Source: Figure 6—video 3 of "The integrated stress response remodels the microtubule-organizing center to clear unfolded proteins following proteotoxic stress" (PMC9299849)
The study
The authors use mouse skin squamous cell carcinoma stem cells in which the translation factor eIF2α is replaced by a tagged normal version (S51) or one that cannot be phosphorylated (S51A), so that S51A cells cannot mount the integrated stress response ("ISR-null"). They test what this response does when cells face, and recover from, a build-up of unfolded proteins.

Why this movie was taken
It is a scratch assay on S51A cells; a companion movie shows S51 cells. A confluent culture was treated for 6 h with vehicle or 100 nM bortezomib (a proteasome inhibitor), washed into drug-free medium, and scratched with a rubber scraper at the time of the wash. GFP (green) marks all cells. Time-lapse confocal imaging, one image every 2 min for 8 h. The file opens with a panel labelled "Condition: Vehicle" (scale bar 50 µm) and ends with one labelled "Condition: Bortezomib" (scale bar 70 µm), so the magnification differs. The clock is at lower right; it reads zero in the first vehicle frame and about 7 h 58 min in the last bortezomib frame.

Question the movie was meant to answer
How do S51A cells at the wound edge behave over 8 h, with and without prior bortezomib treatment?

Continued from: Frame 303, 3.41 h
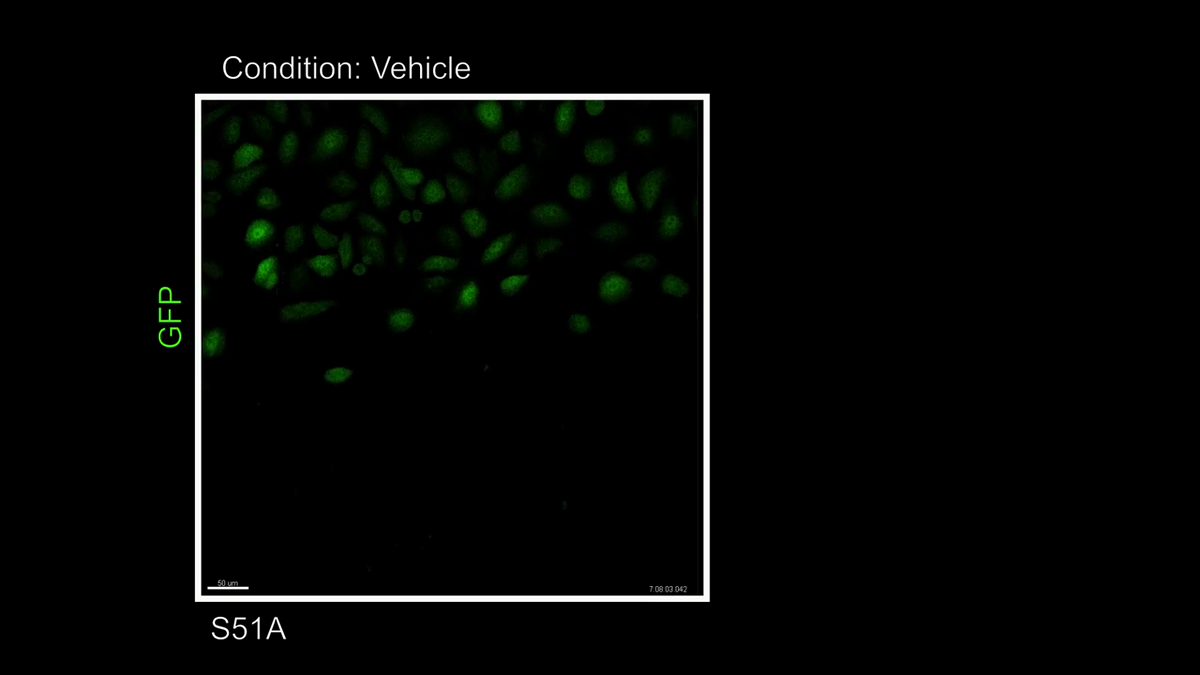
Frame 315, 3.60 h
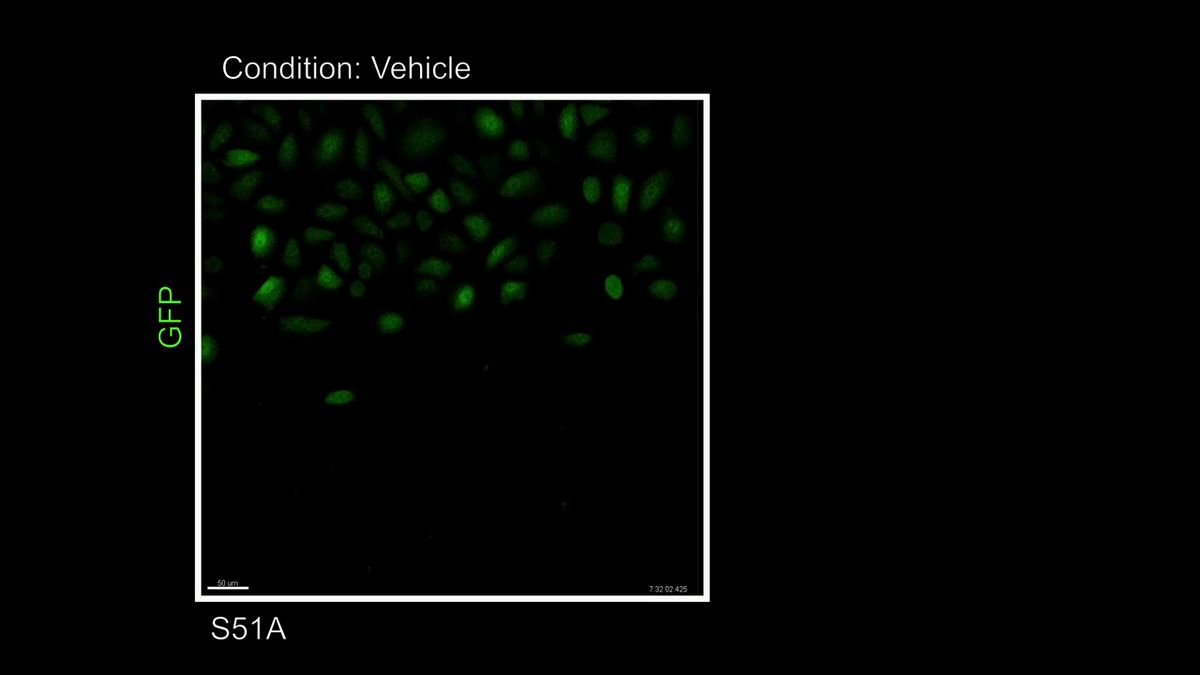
By 7 h 32 min, the unstressed S51A sheet is still pairing advance with division, and cells near the far end are now entering mitosis. A large cell just behind the margin there contracts into a smooth, bright oval by about 7 h 24 min, and a dimmer neighbour becomes a smooth disc by 7 h 28 min. In the larger cell, the mottled, nucleus-like GFP pattern evens out, as expected if the nuclear envelope breaks down while the cortex stiffens. Neither has divided, so mitosis is probable rather than shown.

Both recent daughter pairs are separating: one from about 16 to 30 µm while spreading into angular shapes, the other only to about 23 µm and still compact, so re-adhesion proceeds at different rates.

The former follower slows from 1.7 to about 1.1 µm/min, still broadside; cells behind it gain roughly 10-20 µm. A far-end edge cell lengthens along the margin while advancing about 20 µm, perhaps another broadside crawler. The foremost central cell and the pioneer still slip mostly sideways, so the front remains uneven.

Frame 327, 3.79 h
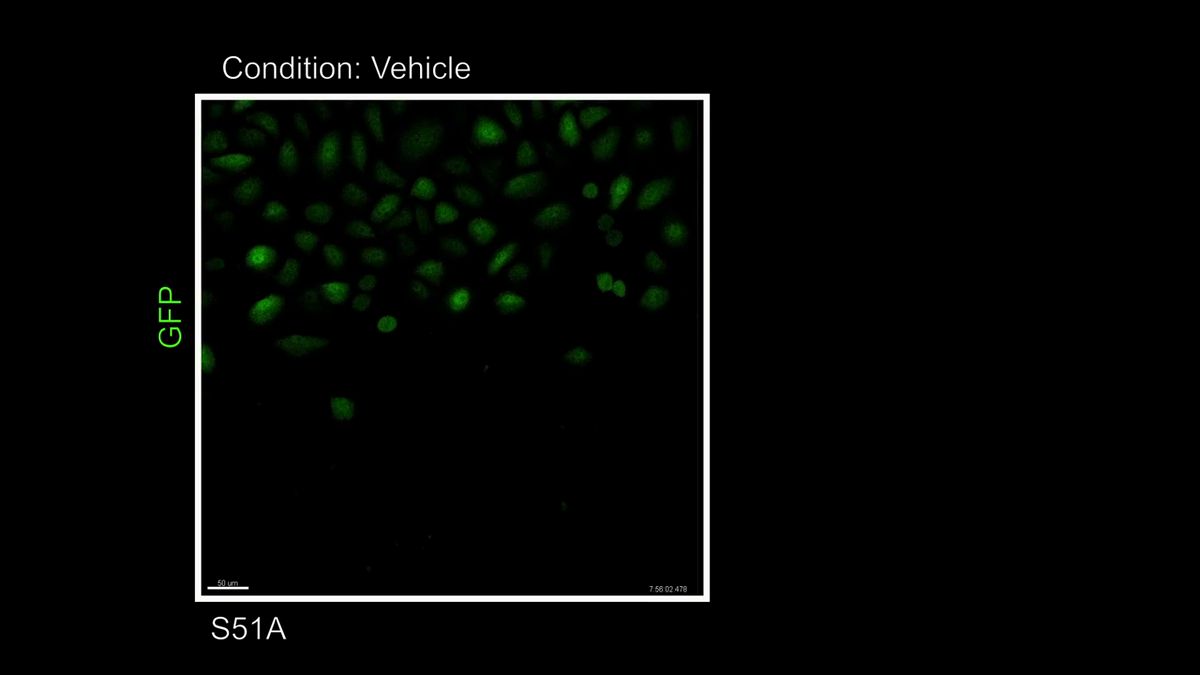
The two rounded cells near the far end were mitotic: both stay single until about 7 h 48 min and are paired bodies by 7 h 52 min. Cleavage within one short interval fits rapid ring constriction. A nearby oval shrinks into a small sphere by about 7 h 40 min, and the edge cell beside the former follower loses its mottled interior and becomes smooth and round by 7 h 44 min. Both are probably entering mitosis, the latter giving up its advance while rounded.

The former follower slows again, from about 1.1 to 0.55 µm/min, and broadens as its long axis begins to swing away from the margin; it is probably reshaping its leading edge. Cells behind it gain roughly 15-22 µm and now match or outpace it. Two daughters about 50 min past cleavage are still compact, yet both shift about 15 µm woundward, perhaps carried by neighbours. The pioneer broadens and gains about 12 µm into the wound, a late turn from sideways drift. The probable far-end broadside crawler shortens while gaining about 20 µm.

As the vehicle run nears its end, unstressed S51A cells still move and divide, but the wound remains largely open.

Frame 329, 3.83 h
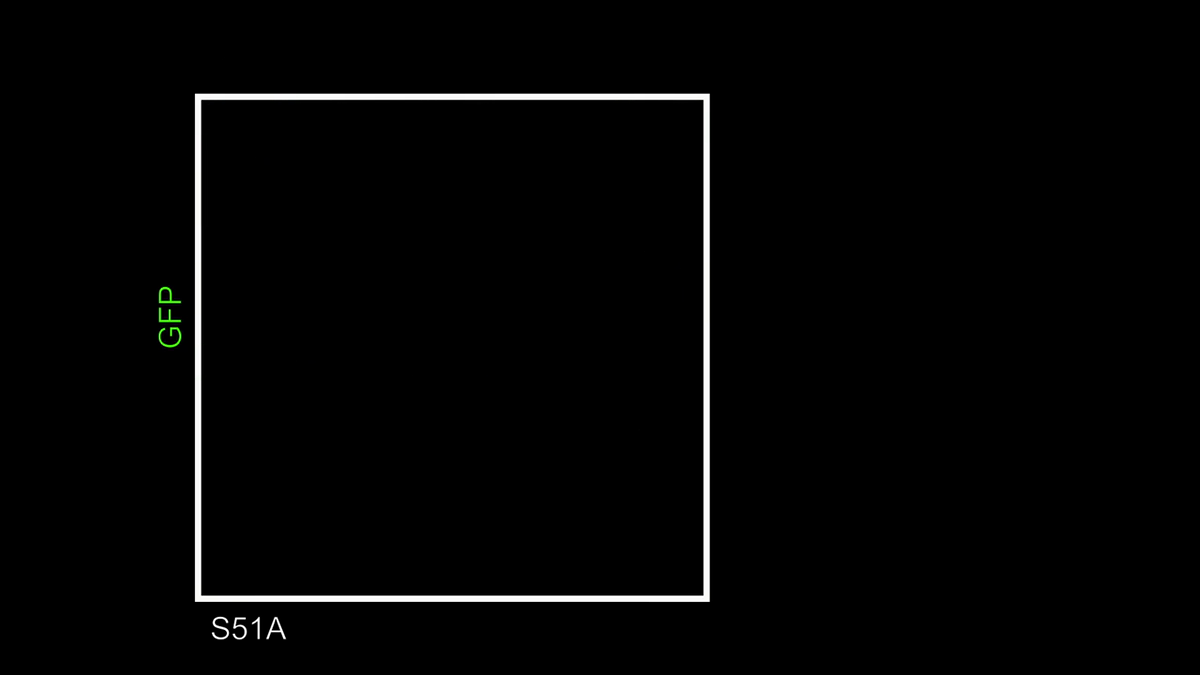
The empty panel is the break between the two conditions, not a loss of cells or GFP: the unstressed S51A sheet is intact in its last image at about 7 h 58 min. In those final 2 min the crawling cells barely shift, as expected at about 1 µm/min. The smooth, round edge cell beside the former follower is still single, so its mitosis remains probable rather than shown. The small sphere near the far end appears to stretch into a short oval without pinching, which could be anaphase elongation, but one image cannot establish it.

The vehicle baseline is therefore set. Without stress, cells lacking the eIF2α brake crawl, locally align and divide repeatedly, yet leave the wound largely open after 8 h. Limited closure alone after bortezomib would not reveal a defect; reduced crawling, respreading or division would be more telling, with distances read against the new scale bar.

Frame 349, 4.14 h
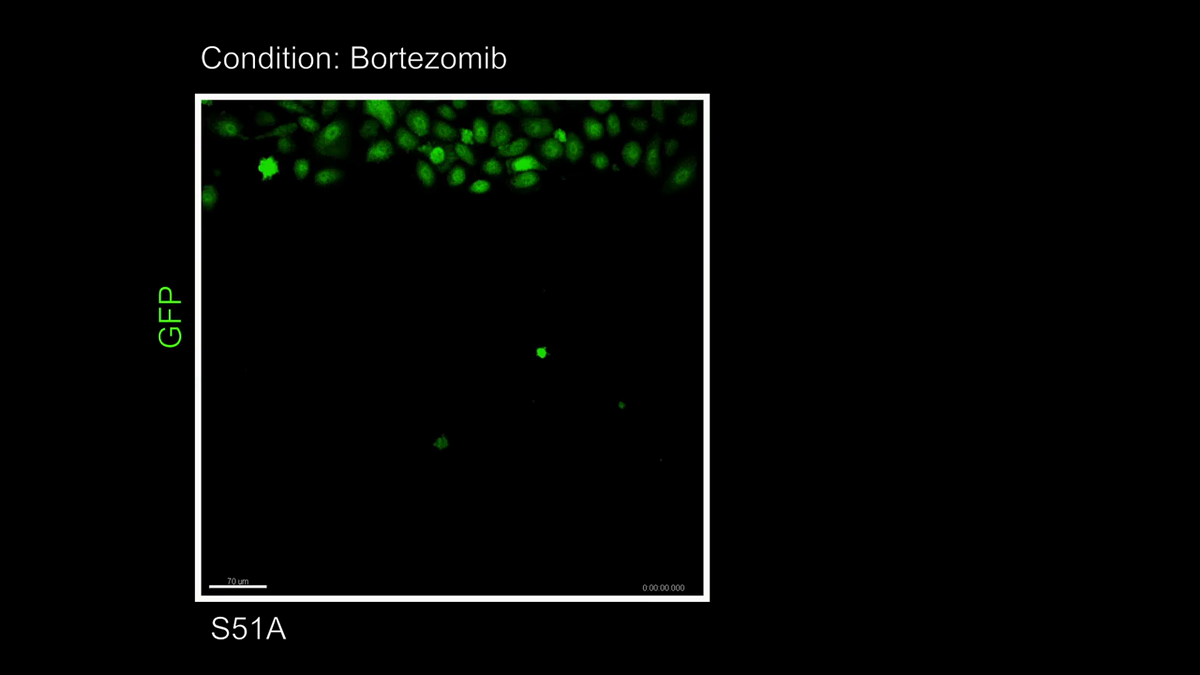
These S51A cells have just come out of 6 h of proteasome block and been scratched. Bortezomib holds the proteasome's catalytic sites reversibly, so degradation should recover only gradually after washout. Undegraded and misfolded proteins have probably accumulated, and without eIF2α phosphorylation the cells cannot ease that load by slowing initiation through this route.

Even so, most cells remain attached and GFP-filled, with brighter nuclear regions, in a loosely packed, uneven margin. Edge cells are mostly compact ovals rather than obvious spindles, with no clear broad lamellipodia. This may be reduced spreading, but vehicle edge cells also lacked a shared polarity at time zero.

A few cells look damaged: one bright edge cell is scalloped all around, and two small bodies within the sheet are lobed. Blebbing from apoptosis is likely, though scraping could also cause it. Three small bodies in the wound are probably dislodged cells or fragments. Movement cannot be judged yet, with the clock at zero.

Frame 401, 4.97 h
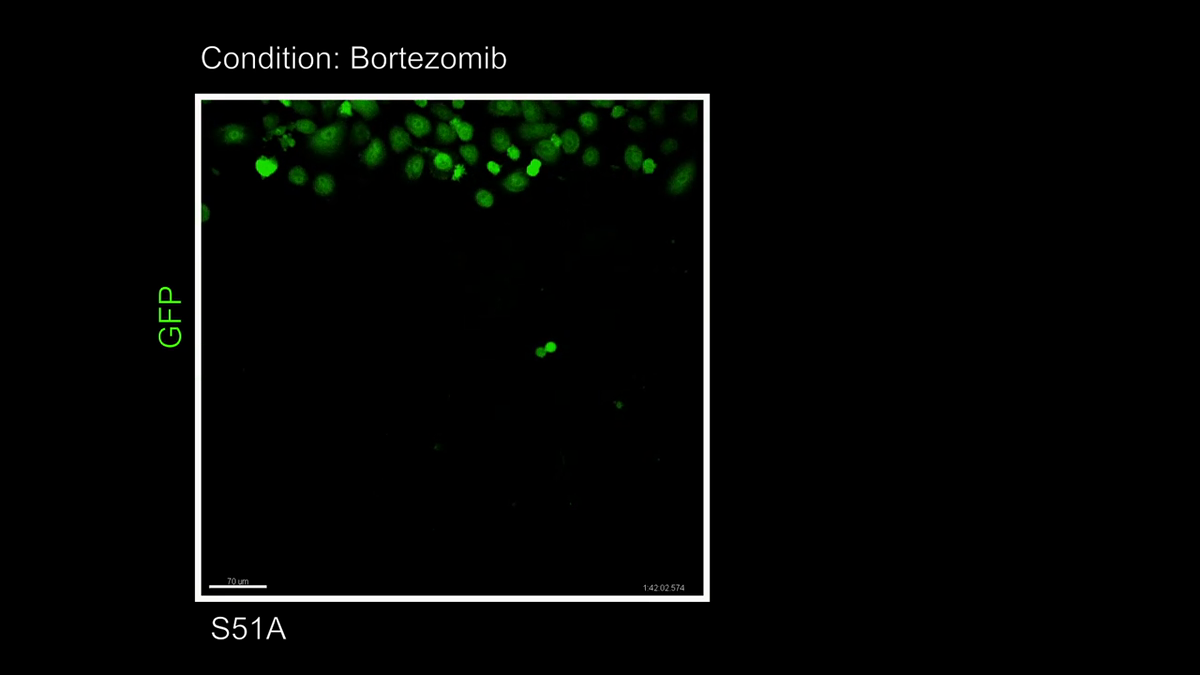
Over the first 1 h 42 min after washout, S51A cells are dying within the sheet rather than closing the wound. At the central margin, one cell collapses into a small bright body by about 18 min and turns ragged by 50 min. Two neighbours also shrink and become lobed, and a large bright edge cell pulls in, is scalloped by 1 h 24 min, then becomes two smooth lobes. Blebbing before that shape favours apoptosis over cytokinesis. Toward the far end, a spindle still intact at 1 h 34 min is a small bright body by 1 h 42 min. In apoptosis generally, caspase-cleaved ROCK1 drives myosin contraction and membrane blebs. Cells well separated in time and position are affected, which weakens scraping as the main cause; unrelieved proteotoxic load is likelier.

Surviving edge cells stay rounded or oval; the foremost gains only about 13 µm, others about 0-20 µm, whereas the vehicle pioneer gained about 50 µm in 2 h.

In the wound, one body nearly vanishes by 1 h 24 min, probably through rupture or detachment. Another becomes a pair of unequal brightness, perhaps a large bleb or a settling cell rather than a division.

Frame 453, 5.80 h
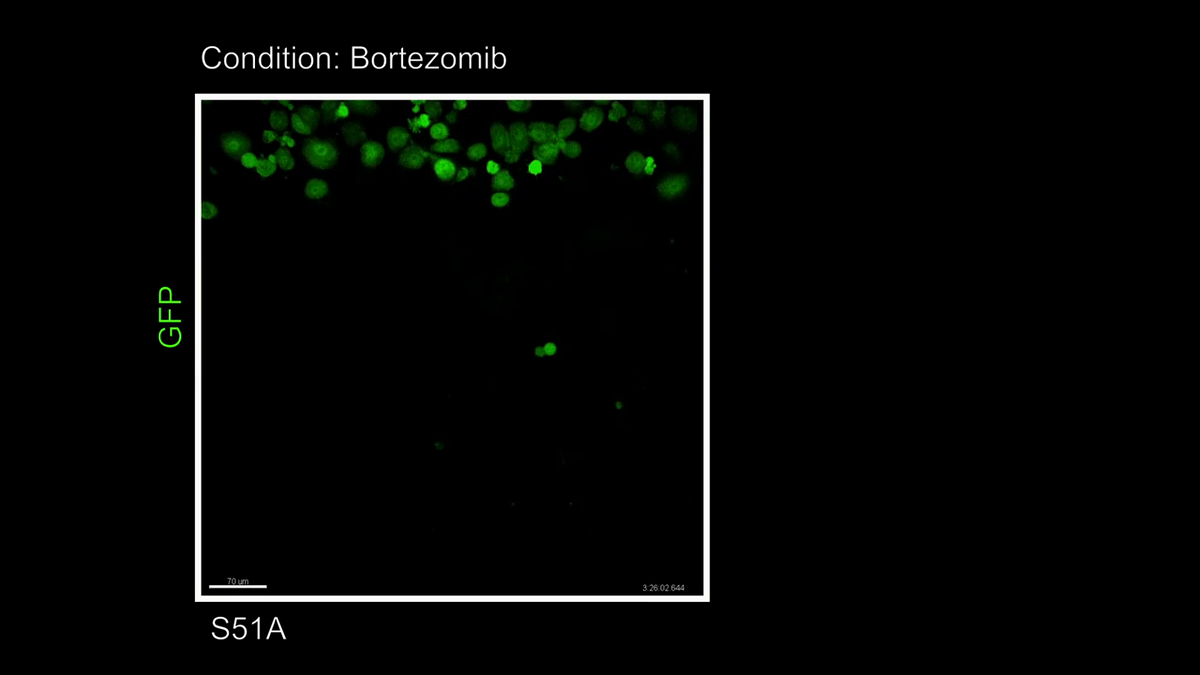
Cell death continues in the S51A sheet up to 3 h 26 min, and survivors barely advance. An oval cell behind the margin that still showed a distinct nuclear region collapses into a small bright sphere by 2 h 16 min, then turns ragged and lobed. This delayed collapse, hours after scraping, supports apoptosis from lingering proteotoxic damage. The central two-lobed cell breaks into many lobes from about 2 h 16 min, then draws in to one dense, still bright body by 3 h 26 min, so it was not dividing. The edge cell scalloped since time zero takes another course: it swells smooth, balloon-like blebs from about 2 h 8 min and its GFP dims steadily. Its membrane is probably becoming leaky, as in secondary necrosis. A shrunken central edge cell also fades by about 3 h 8 min.

Survivors gain only about 0-20 µm woundward, at most 0.2 µm/min, against 1-1.7 µm/min for the fastest vehicle cells. The foremost slides about 20 µm sideways, and another retreats, so they can move but do not sustain outward crawling. No clear division appears. The pair in the wound neither spreads nor moves, making a settling cell less likely.

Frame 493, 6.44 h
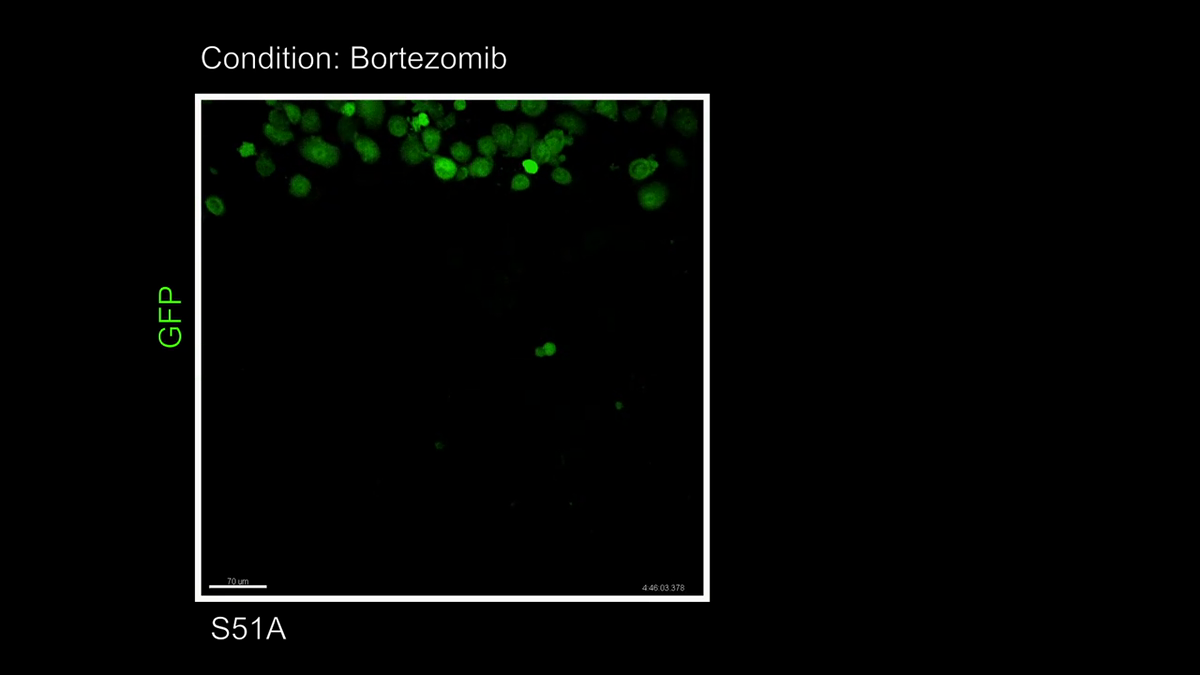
The bortezomib-treated S51A sheet is still losing cells to 4 h 46 min, and the survivors crawl without holding an outward direction. Beside the balloon-blebbed edge cell, an oval cell still intact at about 4 h 20 min becomes a bright, spiky sphere by 4 h 32 min and shrinks further. This delayed collapse fits apoptosis with actomyosin blebbing, probably from damage that outlasted the drug. A small bright body at the central edge fades after about 3 h 40 min, where membrane leakage or detachment is likely. At the far end, the lobed remnant pressed against a round survivor merges with its outline and loses its brightness by about 4 h 20 min, while ring-like structure appears inside that survivor. Engulfment by the neighbour is probable, although the two could simply overlap in depth.

The foremost central cell retreats about 20 µm while sliding a similar distance sideways, and the cell behind it moves the opposite way and also back. One edge cell gains about 14 µm while drifting 25 µm sideways; another apparently gains 30 µm, about 0.4 µm/min. Motility machinery thus still works in some cells, but stable polarity or adhesion is probably impaired. No clear division appears.

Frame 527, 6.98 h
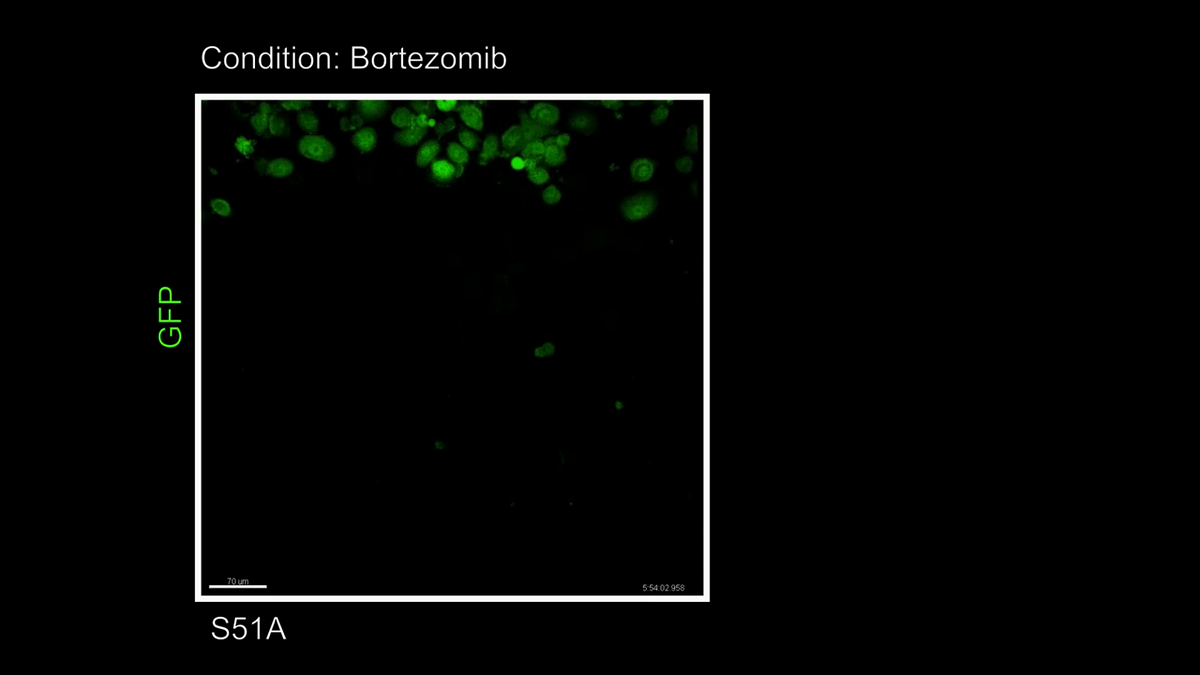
Earlier apoptotic S51A cells are still breaking up nearly 6 h after washout, while survivors keep crawling without a shared direction. At the central margin, the compact bright body left by the cell that collapsed near 1 h 24 min splits into two unequal bodies by about 4 h 58 min. One becomes a cluster of fragments by about 5 h 10 min and is gone by 5 h 20 min; the other stays a smooth sphere that never respreads. With blebbing hours earlier, this is late apoptotic fragmentation and not cytokinesis. A live neighbour slides into the cleared spot, so engulfment is possible but unproven. The earlier spiky sphere crumbles into many small lobes, and the pair in the wound steadily dims, probably leaking GFP. No spread cell clearly begins to collapse in this interval, so new deaths may be slowing.

One edge cell gains about 22 µm woundward (0.3 µm/min) and another about 12 µm, but two others retreat 17-22 µm while moving about 25 µm sideways. Survivors can therefore move; what seems to be missing is sustained outward polarity. No clear division appears.

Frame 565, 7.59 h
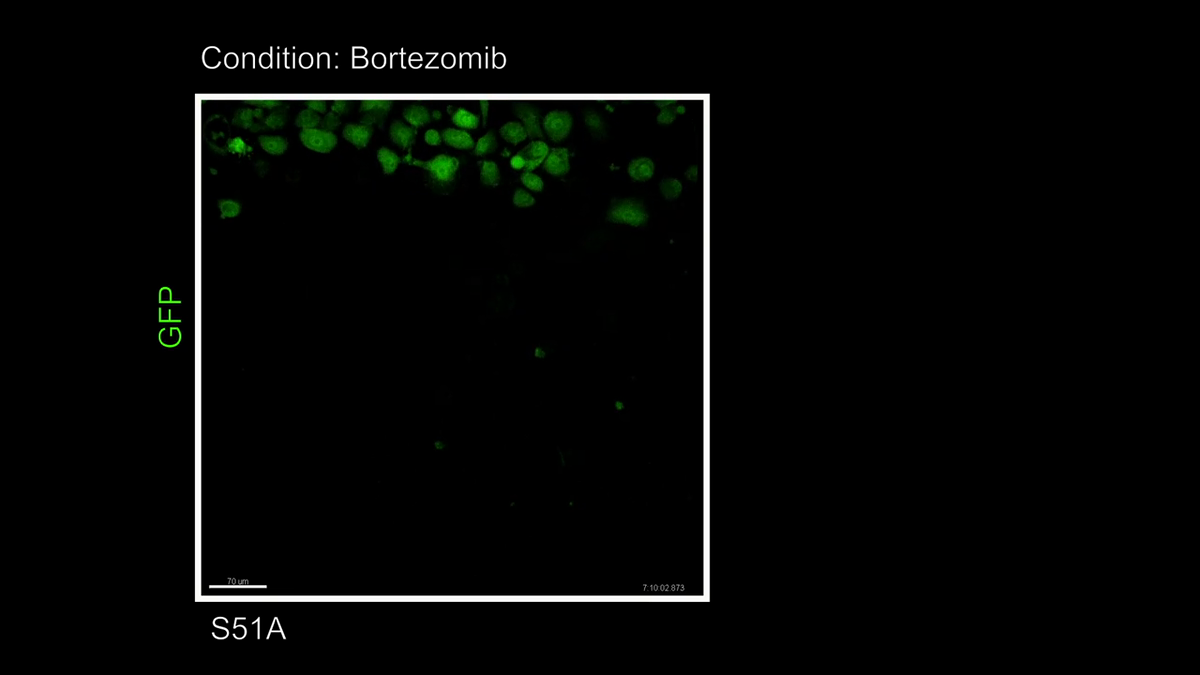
The surviving S51A cells are regaining some shape and motility by 7 h 10 min, but they still don't move together into the wound. At the central margin, one edge cell crawls about 50 µm away from its bright neighbour, almost all of it along the margin (roughly 0.65 µm/min). A neck links the two by about 6 h 32 min, then thins into a beaded strand, probably adhesive membrane stretched as they part. Neither cell rounded, so a cytokinetic bridge is unlikely. The bright cell stays put despite a faint fringe facing the wound, perhaps a thin lamella without productive traction. Several survivors become more angular, possibly respreading as proteasome function returns. One central follower gains about 27 µm (0.36 µm/min), while the foremost central cell gains about 7 µm.

Behind the bright cell, an angular cell contracts into a small, smooth sphere between about 6 h 50 min and 7 h 4 min, without blebs or the brightness of the earlier deaths. Mitotic rounding is plausible, but it is undivided. Near the crumbled spiky cell, a dim cell moves in toward the margin with a thin rim of GFP around a large dark cavity holding small bright bodies. Engulfed remains in a vacuole or stress-induced vacuolation could explain it. Earlier deaths leave remnants, and the wound pair is reduced to one small body by about 6 h 32 min.

